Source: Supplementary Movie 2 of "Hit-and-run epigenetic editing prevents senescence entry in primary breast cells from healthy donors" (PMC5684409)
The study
The authors use transiently transfected dCas9 fused to DNA methyltransferase domains (dCas9 3A3L) to add DNA methylation to the promoters of HIC1, RASSF1, PTEN and CDKN2A in primary human breast cells from healthy donors, and ask how this affects cell behaviour. The control construct, 3A3LΔ, is catalytically inactive.

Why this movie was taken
It is one of a pair comparing seeding densities. Primary myoepithelial cells from donor 1 were transfected with guide RNAs for the four genes, magnetically sorted on day 2, and reseeded on day 10 in a 96-well plate. This is the low-density well (780 cells per cm as printed, probably per cm²); the other movie uses 3120. The legend says "3A3L or 3A3LΔ", so which construct is shown is not certain. Single panel, label-free greyscale IncuCyte images, 10x, no fluorescent marker, one image per hour. The printed clock runs from day 3, 16:00 to day 7, 6:00; its zero is not stated but is probably the start of imaging. Field 1.70 x 1.27 mm; scale bar 300 µm.

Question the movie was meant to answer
How do the number, position and shape of cells seeded at this density change over time?

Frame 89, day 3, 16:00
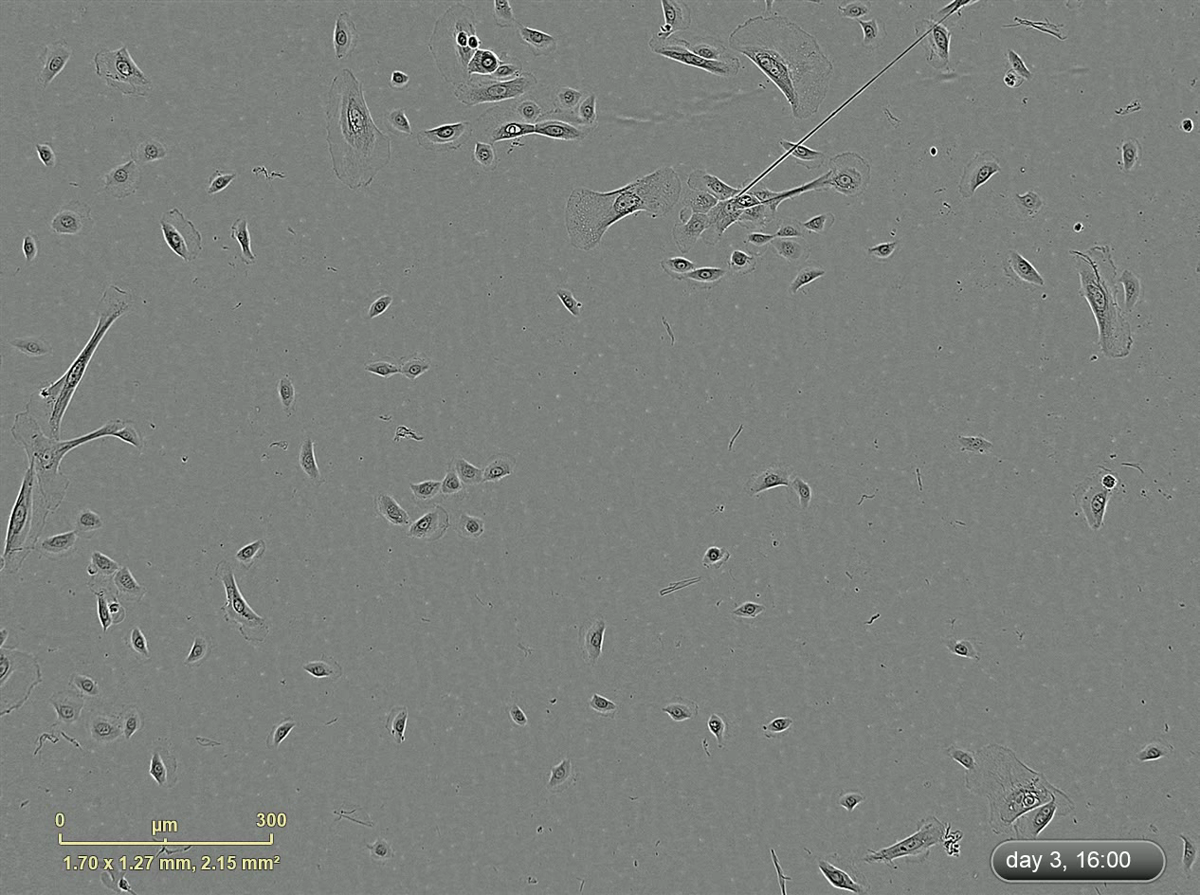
These are primary human myoepithelial cells, the contractile basal cells that surround the breast's luminal epithelium. On plastic they attach through integrins, crawl with actin-driven lamellipodia and divide, but normal cells eventually stop: p16, encoded by CDKN2A, holds RB active, and arrested human mammary cells typically become large (PMC2880432). dCas9 3A3L is meant to methylate and silence CDKN2A and three other growth-restraining genes. Because methylation can be copied at cell division, its effect could outlast the transient transfection. Which construct is present here is uncertain, so growth alone cannot be credited to methylation. This well asks how the cells behave with few neighbours.

The population is sparse but already expanding. Roughly 120 attached cells share 2.15 mm², against only 20-25 in this field at clock zero, which fits the printed seeding density if that is per cm². A fivefold rise in under four days points to earlier divisions, though immigration could contribute. Most cells are small, compact spindles or polygons, as expected of cycling cells. A minority are many times larger, thinly spread and granular, probably senescent or close to it, although shape alone cannot prove arrest. Touching pairs and small clusters may be recent daughters or cells that met by migration. A few rounded, refractile cells could be entering mitosis, loosely attached or dying. Ample free surface leaves contact inhibition little role so far.

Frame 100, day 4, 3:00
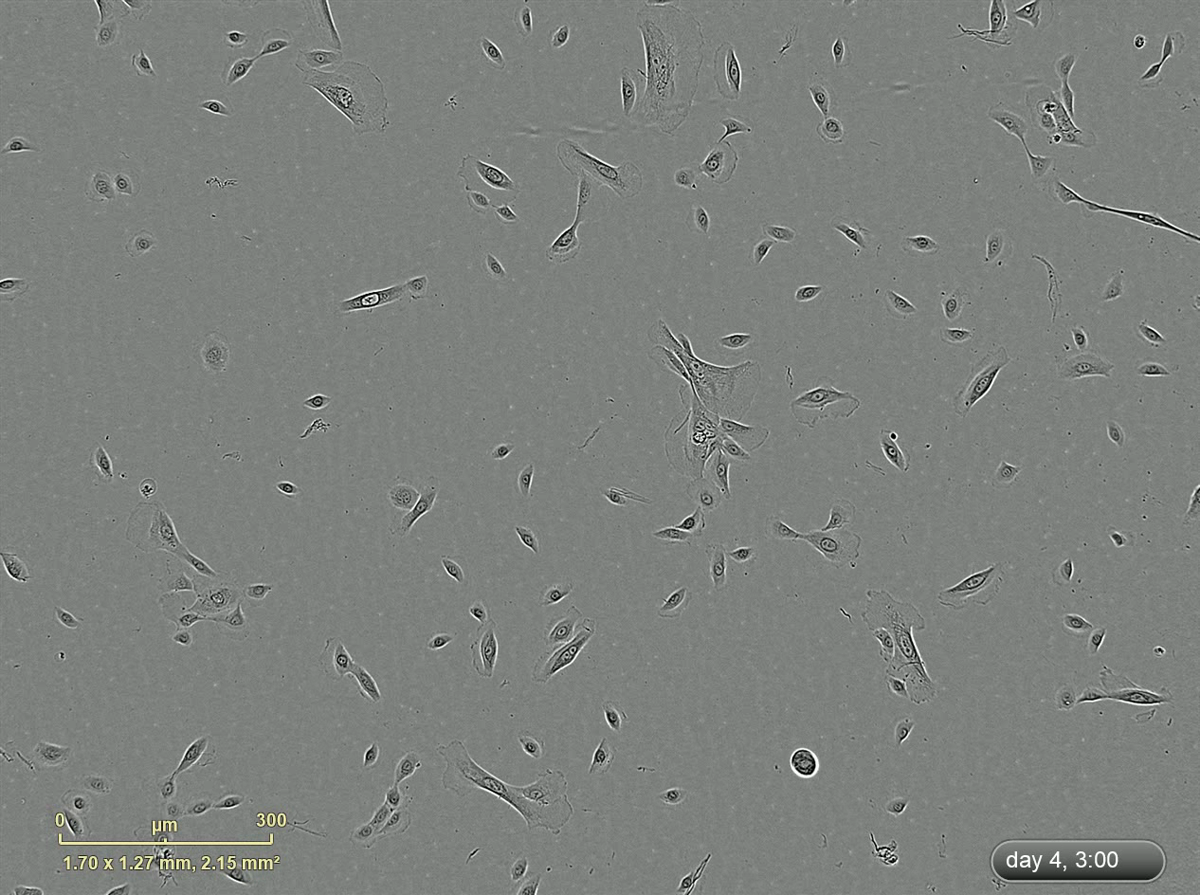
The myoepithelial cells are still proliferating and crawling freely, so the population becomes both larger and more evenly scattered. I count roughly 120 cells rising to 150 in 11 hours. One rounded cell became a touching pair within an hour, probably by mitosis, though immigration also affects the count. Early clusters have dispersed, indicating that daughters do not stay together as cohesive colonies.

The giant cells are not inert. One vacuolated cell travelled about 0.3 mm with small neighbours, stretching into a spindle and then spreading again as it trailed a long, taut filament. The filament, probably a poorly released tail, shortened and was gone by the end, consistent with actomyosin contraction and loss of adhesion. Motility does not exclude senescence. The newly rounded, refractile cell low in the field, about 40 µm across, almost certainly came from a large elongated cell that lay spread at its site an hour earlier. It is probably in mitosis, although detachment is possible. If it divides, size alone would be a poor sign of arrest.

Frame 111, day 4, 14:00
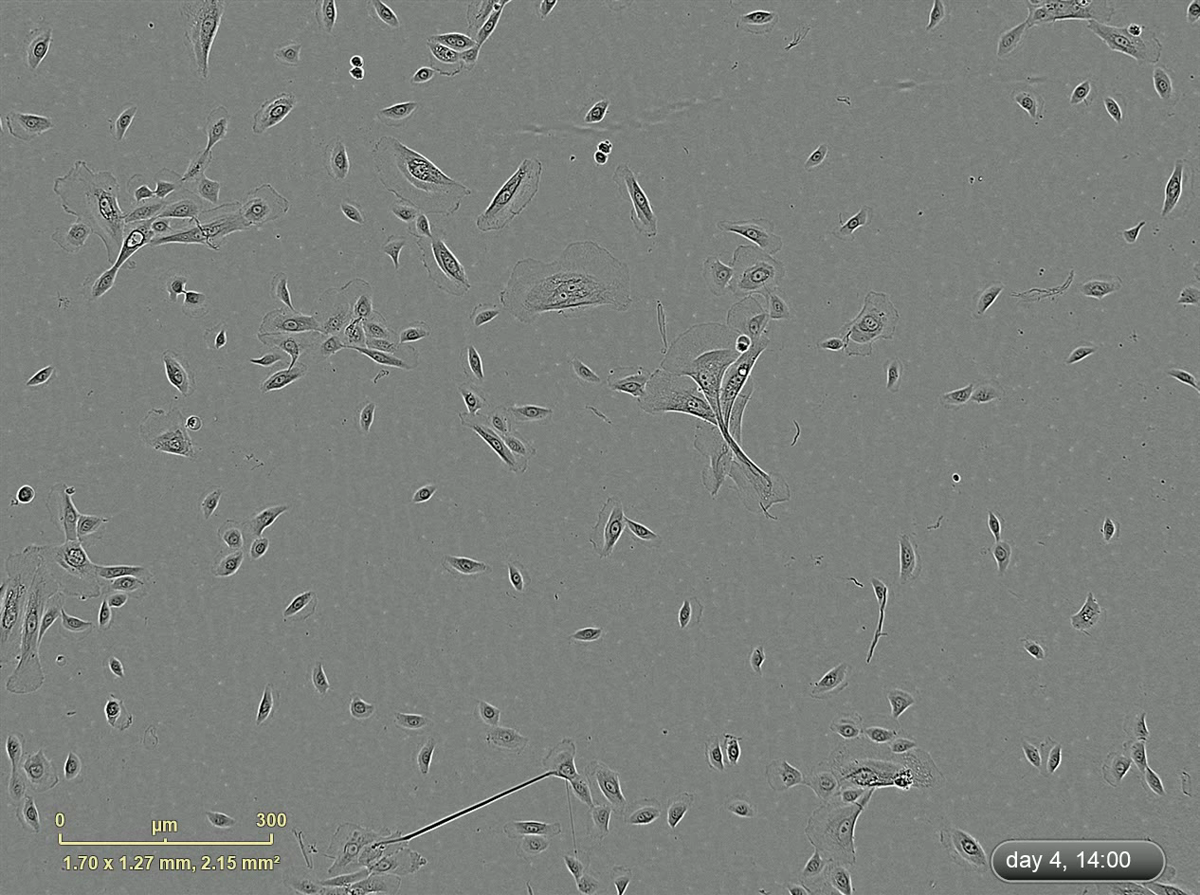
The myoepithelial cells keep multiplying, from roughly 150 to 180 in view, though migration across the borders blurs this. Several small, rounded doublets are probably finishing mitosis; dying cells can look similar. The large rounded cell very probably divided: one hour later two attached cells, one elongated and one spread, touch at its site, each with a nucleus. An enlarged cell can therefore rejoin the dividing pool within about two hours of being fully spread.

Other giant cells remain highly motile. One near the centre narrows into a spindle, then spreads into a broad disc, probably as tail retraction alternates with lamellipodial spreading. Several more, including the vacuolated cell, converge and overlap, and small cells also gather loosely elsewhere. With open substrate still plentiful, the clustering qualifies my earlier picture of dispersal: contacts form and break.

Low in the field, an elongated giant thins between 6:00 and 10:00 into a taut filament, which lengthens from about 0.16 mm at 10:00 to about 0.3 mm at 13:00 as the cell bodies at its two ends move apart. It stays straight while it rotates from steep to nearly level and beyond, so it is a tensioned process anchored mainly at its ends, most likely a stretched tail, although an intercellular bridge is not excluded.

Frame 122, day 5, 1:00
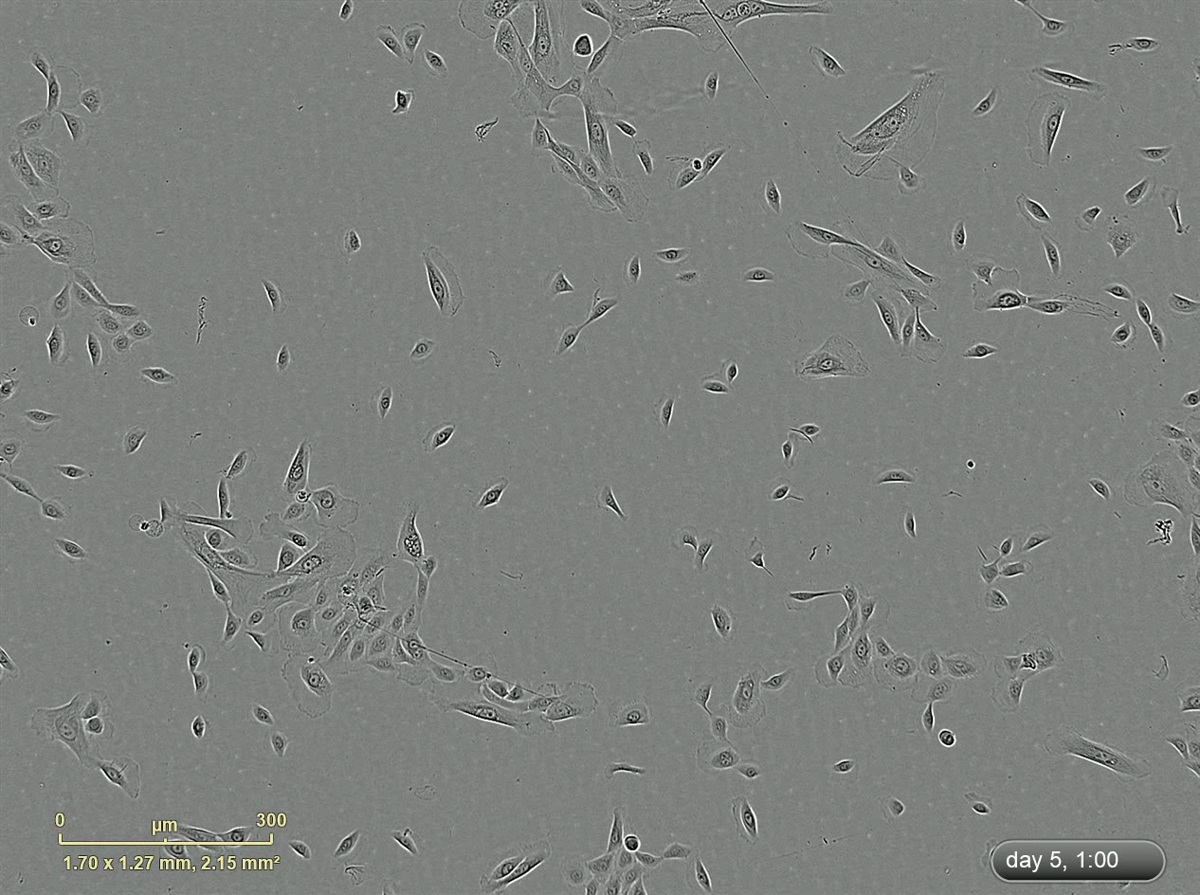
The myoepithelial cells are still dividing, but migration and contact now shape their distribution most. Roughly 180 cells become perhaps 210-220, although whole clusters crossing the borders make this uncertain. Several rounded cells and doublets appear around 20:00-21:00, many probably mitotic, so expansion continues despite the giant cells.

The contacts hold longer than I suggested. A cluster low in the field travels for hours while remaining grouped and gaining cells. A giant spindle about 0.3 mm long enters from the left and shortens nearby, and by 1:00 a dense aggregate mixes large and small cells. Recruitment, as well as division, therefore builds it. Cadherin junctions probably hold it together, while bare substrate remains around it.

The central giant cells elongate, overlap and move to the upper border, where a group of small cells joins them. The lower tether swings, shortens and is lost within about six hours, favouring a contractile process over a static strand. A new taut filament forms among the giants.

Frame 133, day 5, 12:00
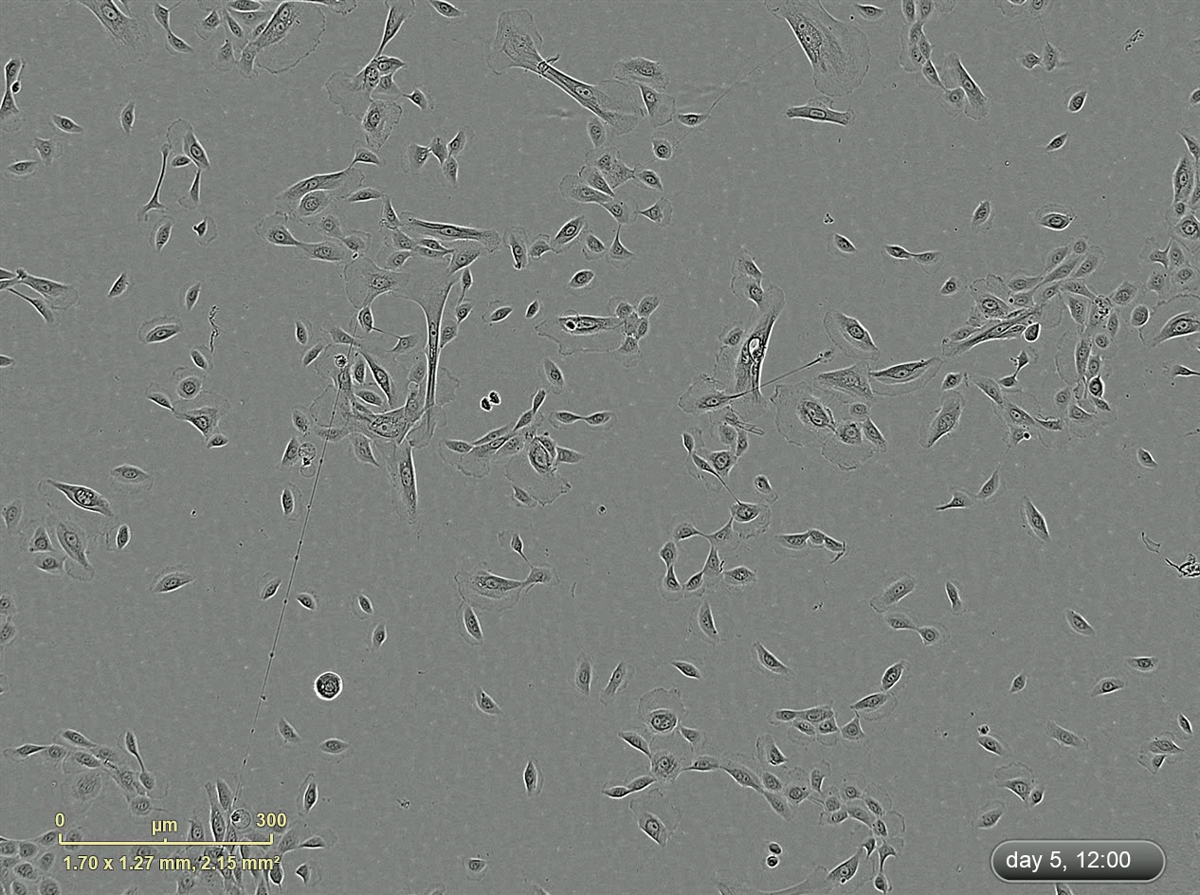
The myoepithelial cells keep dividing, and some enlarged cells now divide too. Roughly 210-220 cells become about 300, with traffic across the borders blurring the count. A giant spindle about 0.15 mm long, still spread at 2:00 at lower right, is a large, refractile doublet at 3:00, and by 4:00 two attached cells with separate nuclei lie in contact there: a complete division in about two hours. By 12:00, another elongated large cell, vacuolated and spread an hour before, has rounded to about 40 µm low on the left, probably entering mitosis, though detachment is possible. Large size therefore does not by itself mean arrest.

The dense aggregate does not stay whole: most small cells shift to the lower-left corner, while giants stretch out of it and help form a new group nearer the centre. A beaded thread about 0.6 mm long finally spans the two groups, probably a drawn-out tail or bridge. Elsewhere, a process lengthens and thins within an hour, then largely disappears as its cells separate, supporting stretch between migrating bodies. The vacuolated giant travels alongside aligned spindles, elongates, then shortens as they part.

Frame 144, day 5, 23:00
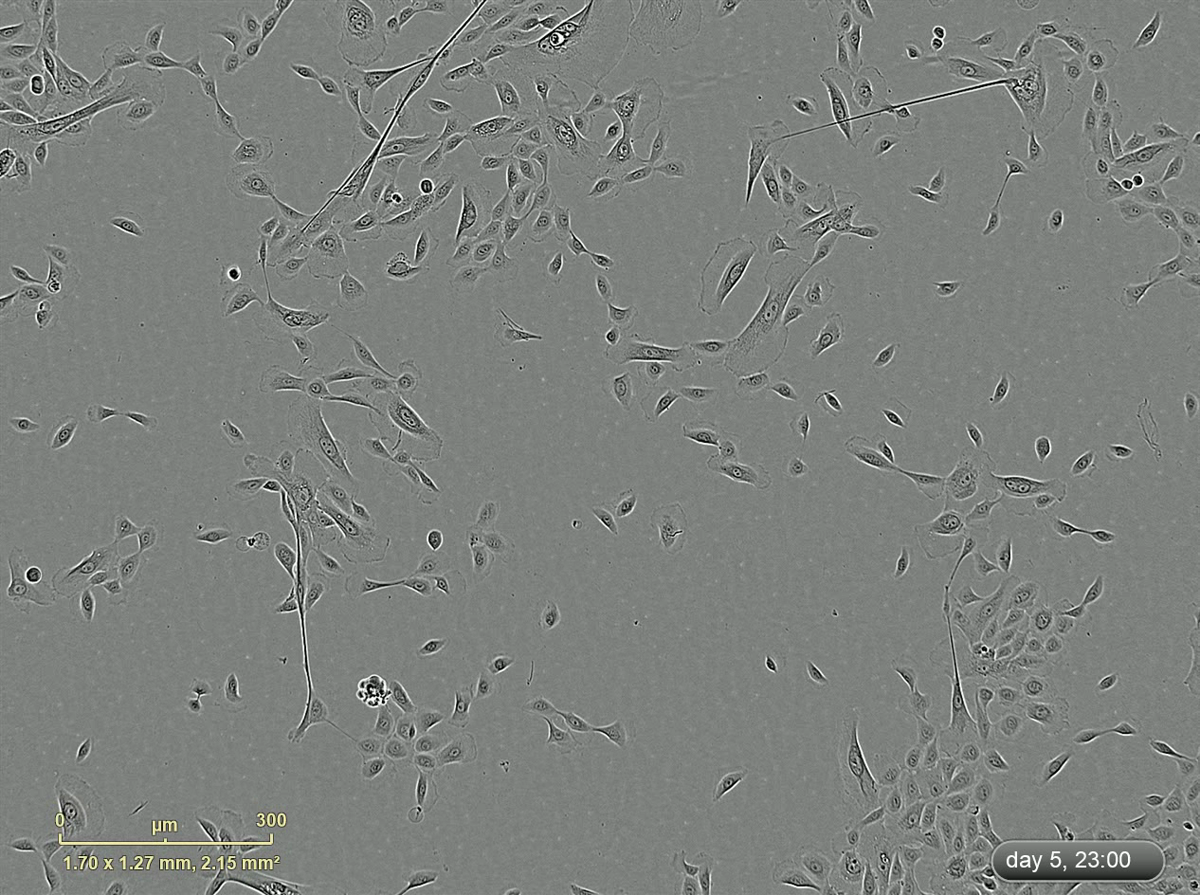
A giant cell now fails to divide while its small neighbours keep dividing. The large cell that had rounded by 12:00 stays a single sphere through 22:00, ten hours later, its interior turning uneven, then breaks into a cluster of blebs by 23:00. Human mitosis usually takes about an hour, so my earlier reading of a cell simply entering mitosis looks too optimistic. It may have stalled in mitosis and died, or detached and then become apoptotic; violent blebbing without death is possible. Small rounded doublets near the upper group appear at 19:00 and are gone by 21:00, as expected of brief divisions.

Numbers reach perhaps 350-380, partly through traffic: small cells gather at the right border, form a dense sheet at lower right by 18:00-19:00, then loosen. Large areas stay bare, so contacts rather than lack of space shape the groups. At upper right, a giant spindle thins into a taut filament over 0.3 mm long as its ends move apart, directly supporting stretching as the origin of these tethers.

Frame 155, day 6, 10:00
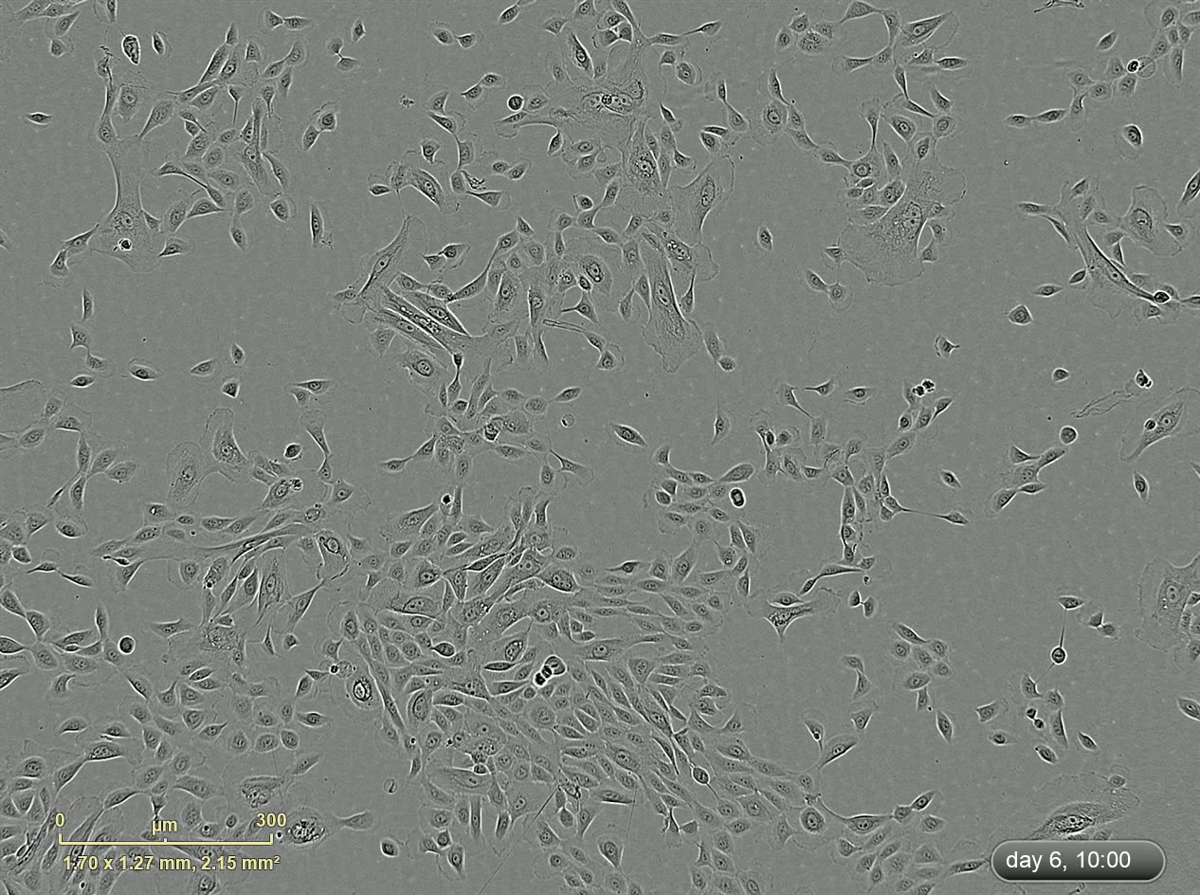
The myoepithelial cells now build a dense sheet while still dividing. From about 6:00, small cells arriving along the lower border meet the cluster drifting in from lower right. By 10:00 they form crowded, aligned rows of spindles over half a millimetre across, probably ordered by mutual contact. Numbers reach perhaps 530-580; small rounded doublets in every frame support division, but immigration contributes to this jump. Bare substrate remains, so crowding is local.

The blebbing giant probably did not die, so I correct my lean toward death: within an hour, by 0:00, a single flat, vacuolated cell lies at its site, and it stays attached through 10:00. Prolonged rounding, blebbing and respreading without visible daughters suggest slippage out of mitosis, which would leave a polyploid cell, though this is unproven. Another large cell, spread at 2:00, is a 40 µm sphere at 3:00 and no longer round at 4:00, consistent with brief mitosis; its outcome is unclear.

The long tethers shorten or vanish by 10:00 as giants gather into broader shapes, supporting their contractile, transient nature.

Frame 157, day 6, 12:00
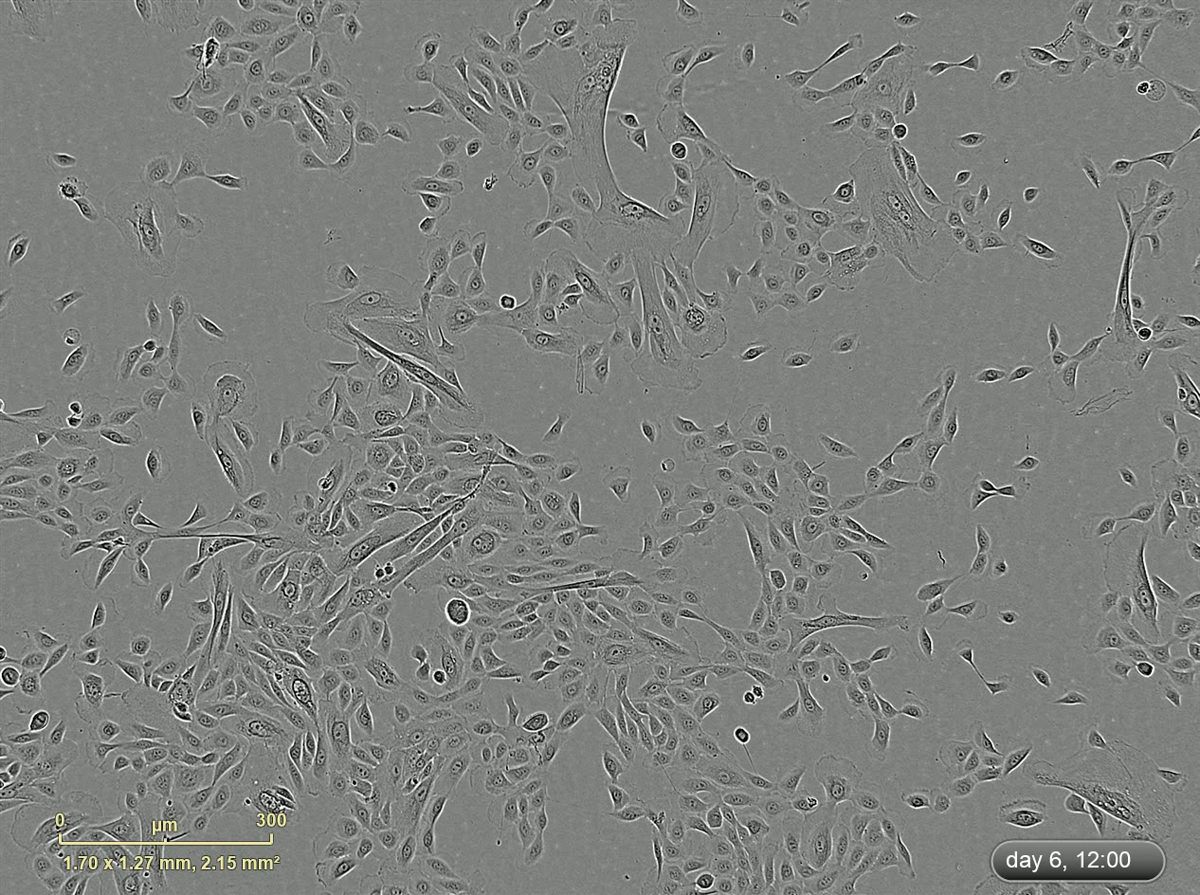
The sheet proves fluid rather than a settled epithelium. The aligned rows of small cells lose much of their order within two hours, and by 12:00 a bare wedge separates two lobes along the lower border. The cells are probably still crawling and exchanging contacts faster than stable junctions can hold them, so my "dense sheet" was a transient crowd.

Division continues: paired refractile cells appear at several sites by 11:00, and most are no longer there an hour later, as expected of cytokinesis and respreading. Numbers are similar or slightly higher, too small a change to separate from border traffic. Within the sheet, a large cell about 40 µm across is fully rounded at 12:00 where a broad spread cell lay an hour before. It is probably entering mitosis, though the earlier giant's failure makes its outcome uncertain.

Giants are also stretching again. Long spindles extend through the crowd, and near the upper border giants draw into an arc with a smooth concave edge, typical of actomyosin tension between separated adhesions.

